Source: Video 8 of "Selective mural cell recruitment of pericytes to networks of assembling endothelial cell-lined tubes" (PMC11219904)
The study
The authors culture human endothelial cells (ECs) with one of two mural cell types, brain vascular pericytes or coronary artery smooth muscle cells (CASMCs), in 3D collagen gels in serum-free defined medium, and compare how the mural cells behave in a vessel network assembly assay.

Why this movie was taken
It belongs to a set (S5-S8) filming living co-cultures whose ECs were primed with VEGF for 16 h before being mixed into the gel. The file has no caption; from its place in the set, the mural cells are most likely CASMCs, and the ECs probably umbilical vein ECs (HUVECs), but neither is labelled. Green is GFP in the mural cells; ECs carry no fluorescent label and are seen only in the grey transmitted-light image. Single panel, 10x objective, one image every 10 min, stated period 0-72 h; no clock or scale bar in the frames.

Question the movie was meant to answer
How do the unlabelled ECs and the green mural cells each change in shape and position over time, and how do they lie relative to one another?

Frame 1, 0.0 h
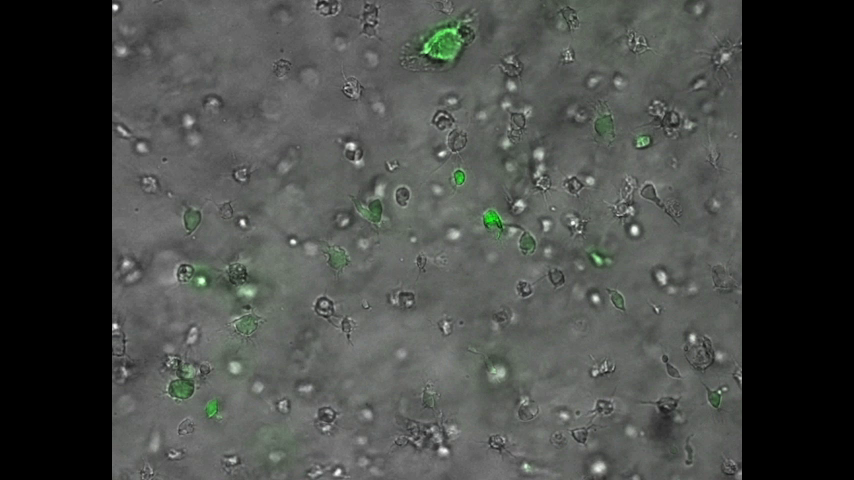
Two cell types have been dispersed as single cells in collagen and must build a vessel network from scratch. In related 3D assays, ECs adhere to collagen through α2β1 integrin, use Cdc42/Rac signalling to drive protrusion and vacuole formation, and cut tunnels with the membrane protease MT1-MMP, joining into lumen-bearing tubes. EC-derived factors such as PDGF-BB then recruit mural cells, which in the case of pericytes travel through those tunnels and coat the tubes. VEGF priming makes ECs more responsive to the growth factors that sustain this assembly. The movie asks whether the GFP-marked mural cells, probably CASMCs, elongate, migrate and associate with ECs in this way.

At the start there is no network. The unlabelled cells, presumably mostly ECs, are separate or in twos and threes, small and rounded, but many already extend fine spikes into the matrix, so adhesion and matrix probing have begun. A few have clear interiors that could be early vacuoles, though focus could mimic this. The GFP-positive mural cells are fewer and scattered, mostly rounded or short and tapered, some with fringes of fine protrusions; one is broadly spread. A few lie close to unlabelled cells, but with no tubes yet, this probably reflects chance seeding rather than recruitment.

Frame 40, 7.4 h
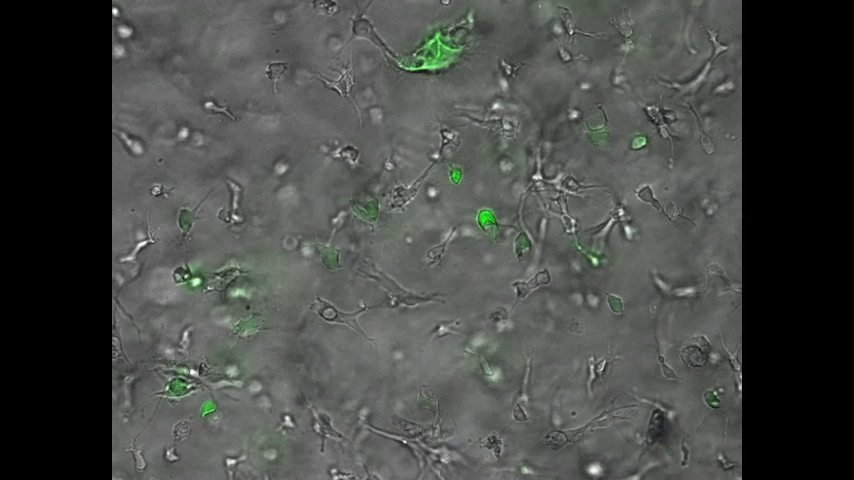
The ECs have broken symmetry and begun assembling, while the mural cells lag. After a quiet first hour, one EC sends a thin process to a rounded neighbour, bridging the gap by 2.5 h; the link then thickens into a cord, so contact precedes consolidation. From about 3.8 h many ECs elongate, and a group right of centre joins into a branched, multicellular cord by 7.4 h. This speed fits Rac/Cdc42-driven protrusion with MT1-MMP opening paths through collagen, though neither is visible here. Neighbours may find each other by chemical cues or by tension along collagen fibres. No continuous lumen is clear yet.

Most GFP-positive cells stay near their starting positions, short and compact, changing mainly their fringes. The broadly spread one draws its flat margin into a taut edge, where an unlabelled cell's process now reaches it, and another lies at the end of the branched cord. These contacts seem to arise mostly from ECs growing toward mural cells, rather than mural recruitment.

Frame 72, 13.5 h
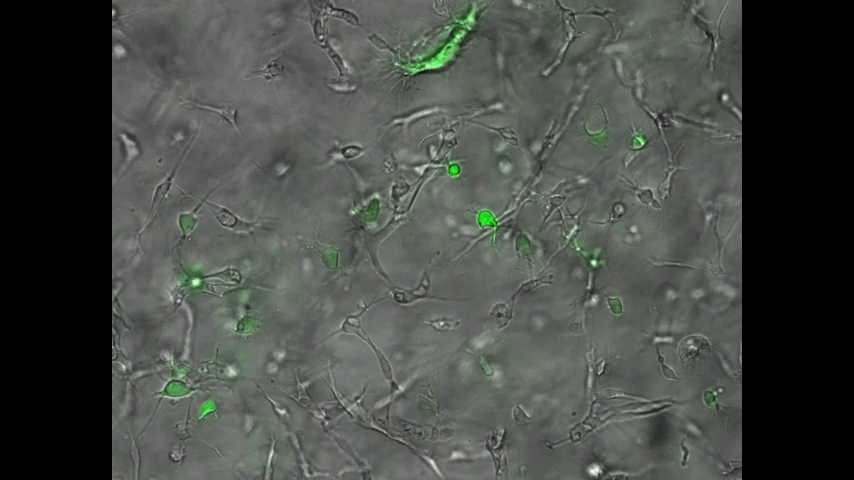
The ECs have moved from local clusters to longer cords, and they do so by remodelling as well as by adding cells. Right of centre, the branched group reorganises: its processes reach the brightest mural cell by about 10.3 h, and by 13.5 h a straight multicellular cord runs past that cell. In the centre, the linked pair first loses ground: its bridge thins to a thread and fades from view near 9.7 h as the lower cell rounds up. The bridge is clear again by 10.6 h, then thickens into a cord whose curved extension meets ECs below by about 12.3 h, joining two groups. Return along the same line suggests a remaining thread or an opened path in the collagen guided it. Some cords, notably at upper left, show paired margins that could be early lumens, but transmitted light cannot establish this.

The GFP-positive cells barely migrate. The brightest keeps its place and a short process as the EC cord arrives, and one nearby cell rounds up beside a cord. The broadly spread cell narrows and sprouts fine spikes at one end, either filopodia or retraction fibres, suggesting contraction or early polarisation. Proximity still arises mainly from EC movement; no mural cell clearly coats a cord.

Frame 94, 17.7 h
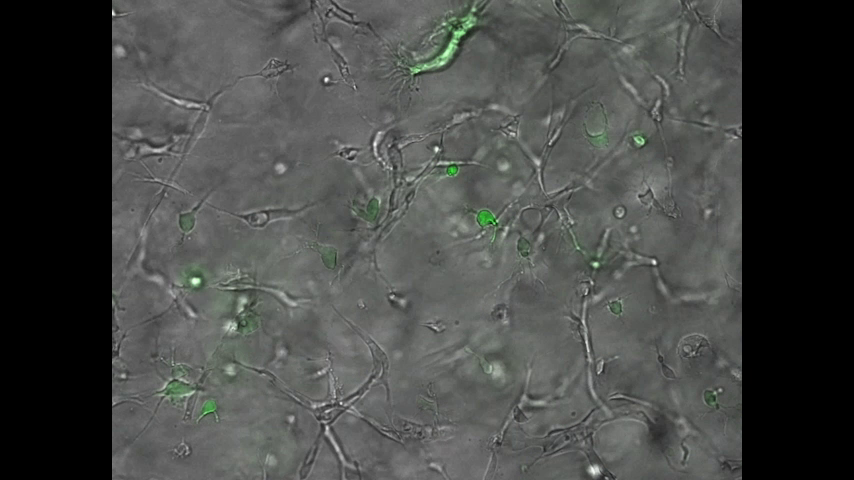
The ECs are now pruning as well as joining, so the network consolidates around stronger junctions. The central bridge from the last note proves temporary: its middle cell loses its crescent-shaped extension by about 15 h and shrinks to a compact, crumpled body. The thread to the ECs below is lost just after 16 h, as the link to the cord above also thins. The crumpled body still puts out a short process at about 16.5 h, so it has probably retracted rather than died. The freed lower EC first blunts its tip, then sends a tapered process back toward the gap by 17.7 h, while its other end merges into a branched node. Unbalanced traction on weak junctions could explain this, though no forces are visible here. To the right, a long cord reaches the lower EC group by about 16 h and persists, and the straight cord beside the brightest mural cell reorganises into a branched junction.

The GFP-positive cells hold their positions. One near the brightest cell grows fine branched processes, and the large spread cell narrows further while keeping its spikes. They are probing or contracting, but still show no clear coating of EC cords.

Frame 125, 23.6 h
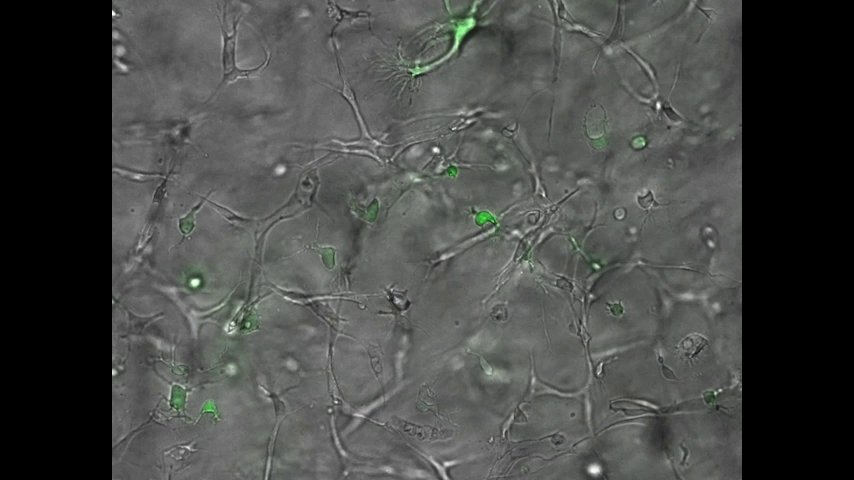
The ECs are now rerouting the network, replacing weak links with new ones while separate groups fuse. In the centre, the thread left by the failed bridge thickens back into a cord by about 18.8 h and reaches the compact cell at its foot. By 21-22 h a fine strand also links that cell to a sprout passing the brightest mural cell. The cord then lets go by about 22 h and the cell crumples again. A spindle-shaped EC left of centre moves toward the middle by about 20 h, then sends a long process down to the lower-left cells; by 23.6 h it is a branched cord. Right of centre, an elongated EC slides into the junction, trailing a process that thins and detaches, while the upper cord regains by 23 h the link there that it had lost by 20.5 h. This suggests that ECs migrate along existing strands, perhaps reusing opened matrix paths.

The sprout passing the brightest mural cell widens from about 20 h into a straight cord with paired margins, possibly an early lumen. That mural cell stays put, and ECs grow over its neighbour, which narrows among them. The large mural cell contracts into a curved body with persistent spikes. Contact increases, but still mainly through EC movement, without clear mural coating.

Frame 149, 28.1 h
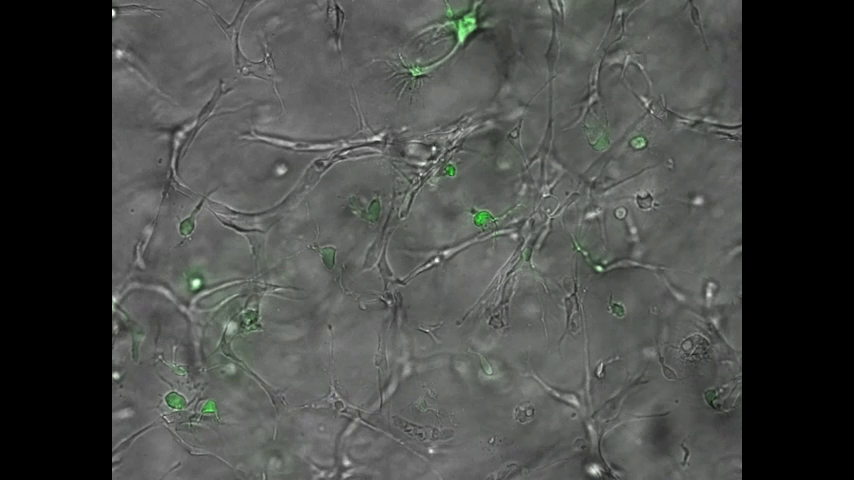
The ECs now build a central junction from three converging parts, so the bridge that was lost twice forms again. The compact EC there spreads into a star by 24.3 h and a process then runs upward from it. By 27.4 h this has thickened and nearly meets a branch descending from the upper cord. The cord beside the brightest mural cell sends a branched, exploratory tip toward the same point and joins as a straight strand by 28.1 h. If the star is the cell that crumpled when the bridge failed, that cell had retracted rather than died. Meanwhile the lower-left cord withdraws, and the strand from above thins to a thread as the upper cord thickens. ECs probably redistribute along shared, already opened paths.

The GFP-positive cells still hold position: two beside the new central cord neither approach nor wrap it, the brightest rounds up with fine processes, and one at lower left rounds. Nearness alone is evidently not enough to draw mural cells onto cords at this stage.

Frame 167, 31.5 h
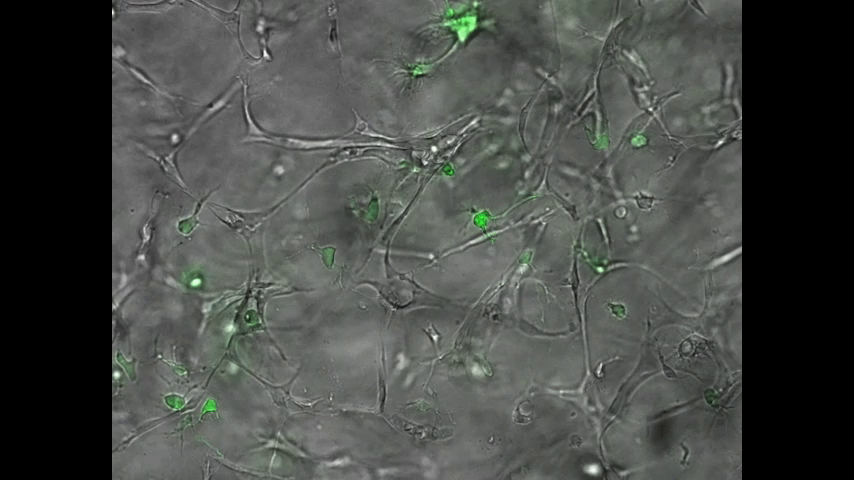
The ECs are still trading connections, and where tension appears to shift, cords become thinner and straighter. At left, a descending branch breaks from the loop by 28.7 h. The loop's right limb thins, loses clear continuity around 29.8 h, then returns as a taut strand by 30.4 h, perhaps because a cell body moved toward the upper cord. That cord's blunt end turns upward and nearly closes on the loop's top by 31.5 h. The central star-shaped EC spreads into a hub with a clear, rounded interior, possibly a vacuole or early lumen, while a spindle EC beneath it moves down and joins a new lower strand. Contractility and reuse of opened collagen paths could drive this.

The mural cells remain almost stationary but are not inert. The brightest lengthens its process toward the EC junction, the first sign that it may be reaching for a cord. The lower-left one rounds up as ECs bundle beside it, so that contact still comes from the ECs, without clear coating.

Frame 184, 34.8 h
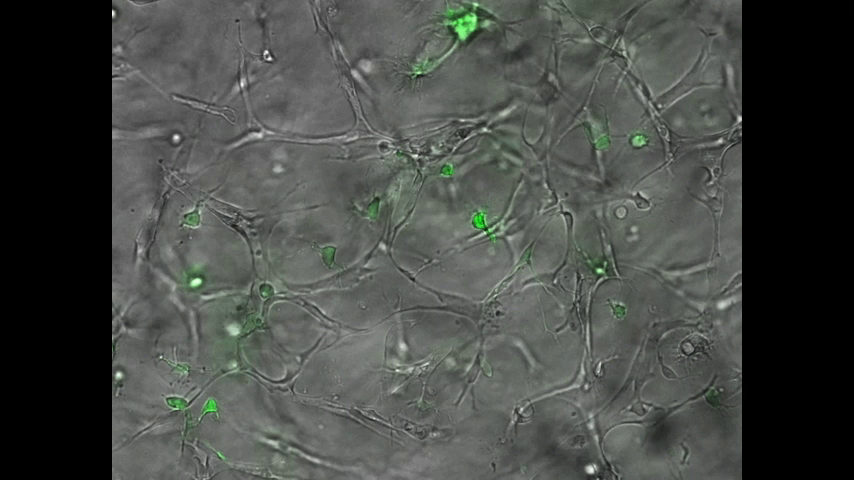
The ECs are turning separate cords into closed loops, spending older links to do so. At lower left, the faint strand above the EC bundle widens from about 32.1 h into a broad, paired-margin segment, possibly an early lumen. From this new node, ECs send branches to the lower loop and toward the central cord, while the old loop's right limb detaches. A descending upper cord also joins and thickens. The central hub stretches into a long strand and loses its clear interior, so that was not a stable lumen. ECs are probably redistributing cell mass along already opened matrix paths.

Mural cells now show their first clear alignment with ECs. At lower left, a fine GFP-positive process lengthens from a spiky patch beside two mural cells, meets the tip of an EC cord by 33.6 h and brightens there. The mural cell that had narrowed beneath the brightest one is drawn out along an EC strand near the hub by 34.8 h. Both are local reaching, since the bodies barely move. In the lower-left bundle, a round GFP-positive cell moves up to the new node, leaving a second body behind; migration, division or carriage by ECs could explain this. The brightest mural cell withdraws its long process, so its reach was exploratory rather than the start of coating.

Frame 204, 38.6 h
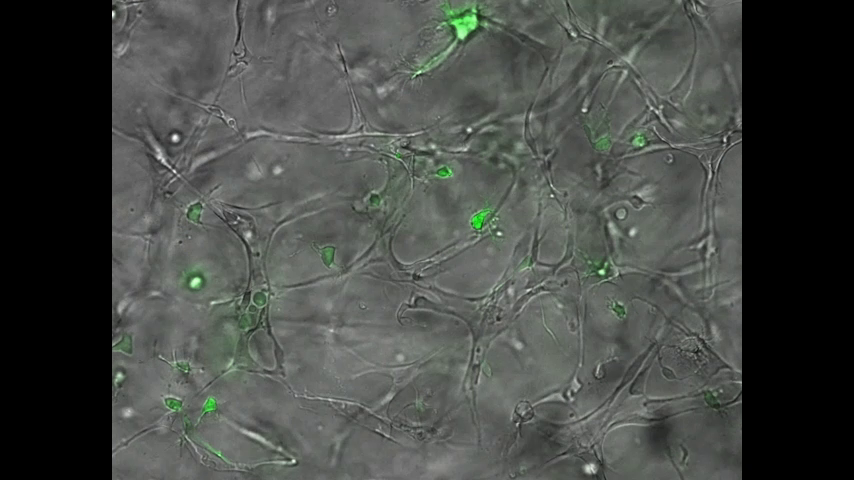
The ECs are putting their mass into fewer, broader cords while loops closed earlier reopen. The new branch from the lower-left node to the central cord parts by about 37 h, but a thin strand spans that gap again by about 38.2 h. A second strand just below it also parts, and its central stump recoils into a blunt, curled end. The descending upper cord detaches from above, leaving a tapering spur. Meanwhile the lower-left cord broadens and a small loop closes below it, and the central hub becomes a wide multicellular node. The cord beside the brightest mural cell gains clear paired margins, but its link to the right-hand junction thins to a thread and is lost by 38 h, as ECs there spread into two parallel strands running down to the hub. Early lumens are plausible, and uneven junctional tension probably selects which links survive.

The brightest mural cell loses its last process as GFP-positive beads appear beside it from about 37.2 h, so the process may be breaking up or blebbing. Its body sits compactly against the widened cord. At lower left, the mural process thickens and lies along the EC strand it had reached. Two rounded GFP-positive cells lie side by side within the lower-left EC cord, without elongating or wrapping it.

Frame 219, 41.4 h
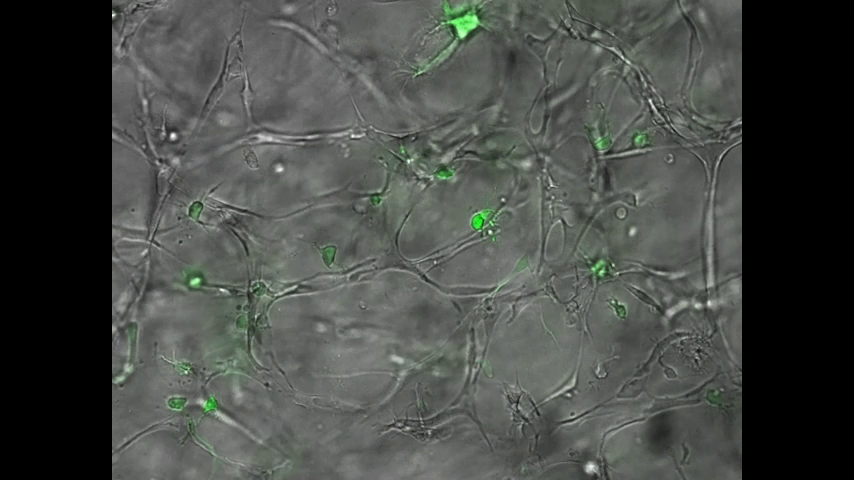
The ECs strengthen a link they had just regained and at the same time thin out the crowded hub. The recoiled central stump is gone within about an hour, while the thin strand from the lower-left node to the central cord broadens into a paired-margin cord by 40.5-41.4 h. A cell body lying along it at 40.1 h suggests that ECs move in on a strand or path that is already there. The cord below that node breaks near 39.5 h and withdraws, and its small loop is no longer evident. Right of the hub, the two parallel strands enclose a smooth oval that persists from 39.5 h. This could be matrix ringed by cells or a lumen, while the ECs above it become ragged.

The brightest mural cell rounds out, with fine spikes and more GFP-positive beads along and across the adjacent cord. These could be short processes or blebs, but not a coat. Near the hub, the spindle-shaped mural cell keeps its tapered process along an EC strand while its body hardly moves. The lower-left mural process also stays along its EC strand and by about 40.5 h turns a new limb downward. Both are local spreading rather than recruitment.

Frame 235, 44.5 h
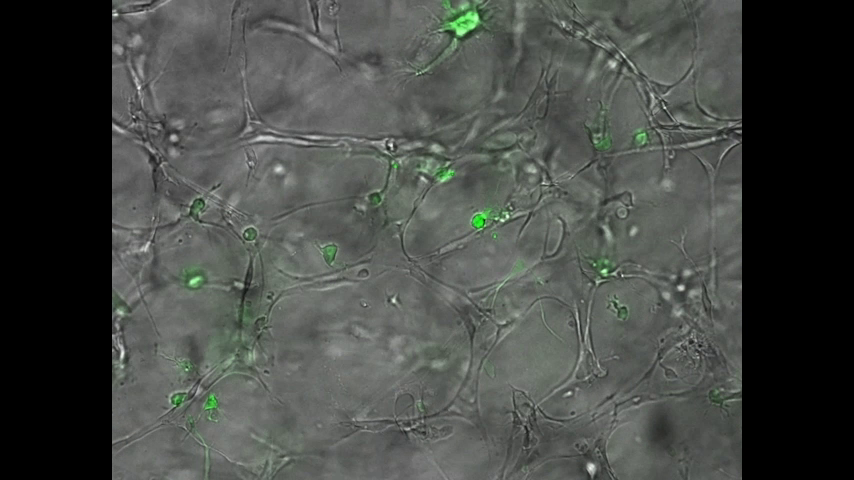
The ECs undo the link they had just strengthened and put new connections elsewhere. By 42.0 h the cord from the lower-left node has parted from the central cord, and its free end draws back into a small rounded knob, so a wide, paired-margin cord is not necessarily a stable tube. Below the hub, an arching EC strand joins the strand descending from a GFP-positive cell, enclosing a new loop. The cord beside the brightest mural cell extends back toward the right-hand junction while the parallel strands there disperse, leaving the oval open, which argues against a sealed lumen.

One round GFP-positive cell moves from the lower-left node up an EC strand, then stops at a junction by about 43.5 h. Without visible spreading, it may be crawling or being carried by EC contraction. The brightest mural cell stays compact as its GFP-positive beads separate, making blebbing or fragmentation more likely than coating. Near the hub, the aligned mural cell keeps its tapered body while its process forks along EC strands. At lower left, the GFP-positive limb lengthens downward away from its EC strand. Both cells still spread without wrapping a cord.

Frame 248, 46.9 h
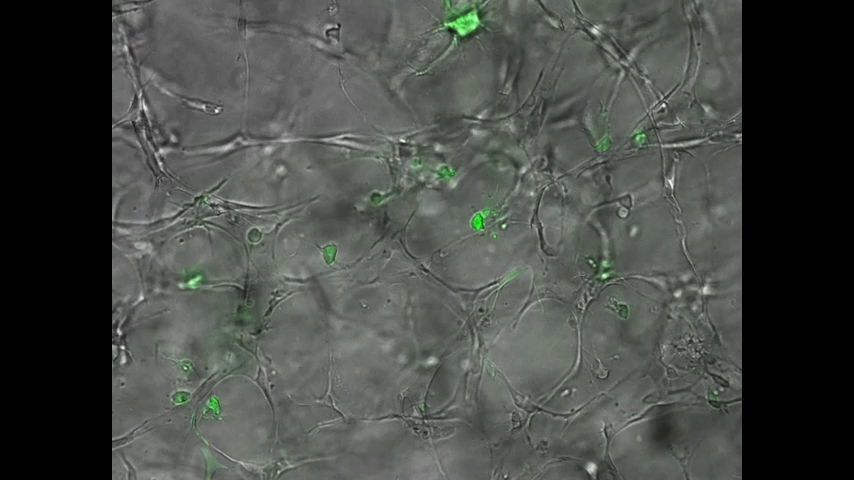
The ECs close the gap beneath the upper cord again, this time by bringing in a third cell. A spindle-shaped EC process grows down from the junction beside a small GFP-positive cell under the upper cord and meets the lower-left cord by about 45.2-45.6 h, as that cord's rounded knob disappears. By 46.5 h fine strands web the site, but they are thin and the cord itself is fading, so this is contact before consolidation. Meanwhile the long strand from the lower-left node to the stalled round GFP-positive cell lets go after about 45.6 h and draws back, probably under EC contraction. At upper left a blunt, paired-margin sprout advances, while the cord beside the brightest mural cell thins.

The released round cell shifts only slightly, so that strand was not holding it in place. Near the hub, the aligned mural cell draws out further along its EC strand with a forked process, and the GFP-positive limb beside the lower-left loop widens into a triangular sheet. Both suggest local mural spreading along or near ECs, though a focus shift could contribute; neither wraps a cord.

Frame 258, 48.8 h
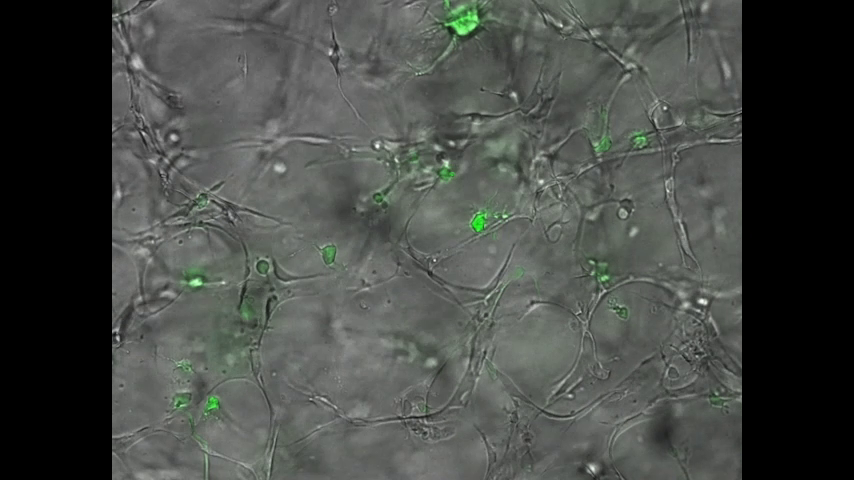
The ECs are consolidating some links while withdrawing others. The blunt, paired-margin sprout at upper left, which had been advancing, shortens steadily and blurs, so that advance was reversible. At lower left, a process from the EC bundle forms a smooth arc down toward the cord below by about 48 h. Beneath the compact GFP-positive cell with beads, a thin EC strand thickens into a link between the central cord and the right-hand junction. At the bottom, a branched EC loses its upright arm as its side arms straighten into a cord. Tension along anchored arms probably favours straight, two-ended links over free ones.

The round GFP-positive cell released earlier shifts downward, mostly after 47.5 h, beside an EC strand that shortens in the same direction. It stays round, so passive carriage seems likelier than crawling. Near the hub, the aligned mural cell's body pales and rounds into a knob, but its thin forked processes still run along the EC strands. Its alignment therefore persists without becoming coating.

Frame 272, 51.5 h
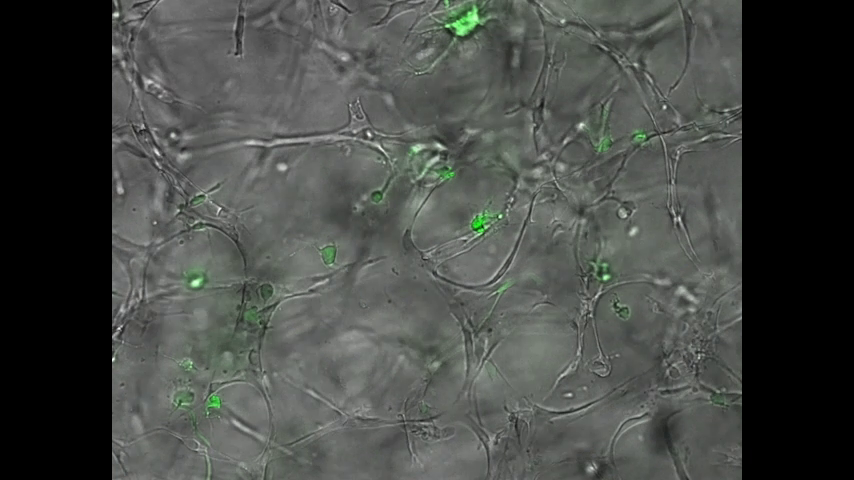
The ECs are exchanging curved or free branches for direct links, most clearly around the beaded GFP-positive cell. A free arm of the central cord sweeps upward and by about 50.5 h reaches the right-hand junction as a smooth arc, while the older link beneath that cell becomes thin and granular. The small ring at the junction disappears by 51.1 h, so it was not a stable lumen. At left, a blunt lower-left branch straightens and lengthens toward the central loop but stops just short. The upper cord thickens as its descending strand is reduced to a forked stump, and the bottom cord loses its curved connection to the central trunk. ECs are probably moving cell mass under tension.

Near the hub, the aligned mural cell slides about one body length along its EC strand between 49.8 and 50.9 h, toward its own processes, while the EC arc beside it sweeps the other way. Crawling or contraction of its processes is likelier than carriage, and this is the clearest mural movement along ECs so far. A GFP-positive cell in the left EC bundle flattens into a spindle, while a round one drops mainly between 50.5 and 51.1 h, perhaps carried by ECs. None visibly wraps a cord.

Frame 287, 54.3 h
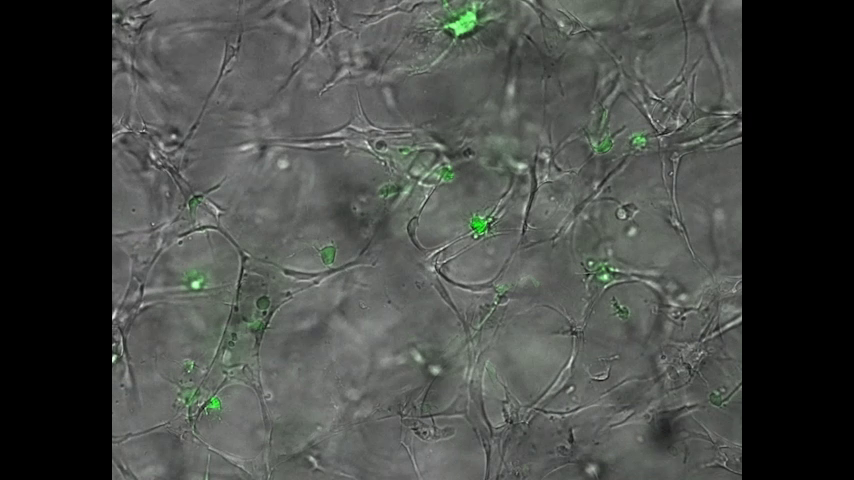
The ECs are bracing the left-hand loop with a second link and letting single-ended branches go. The lower-left branch, which had stopped short of the central loop, gains an arm to its own loop instead: a fine strand from the loop's shoulder reaches it by about 52.4 h, then thickens into a smooth cord by 54.3 h as a long strand below the shoulder becomes more distinct. The blunt upper-left sprout loosens into a spindle by 53.4 h, then stretches toward the left cord, so its earlier shortening may have been repositioning rather than failure. To the right, the stalk ending in a knob persists until 54.0 h, then breaks up, leaving a curved remnant. Tension shared between two anchors probably stabilises some strands.

The round GFP-positive cell in the left bundle stays round as EC strands frame it. Beneath the upper cord, another loses its clear stalk and becomes irregular. The beaded cell becomes compact and spiky. The hub-adjacent mural cell holds its new position and keeps its long process along the EC trunk, while its body roughens against a dark, rounded body, possibly a dying EC. ECs still do most of the moving, without visible mural coating.

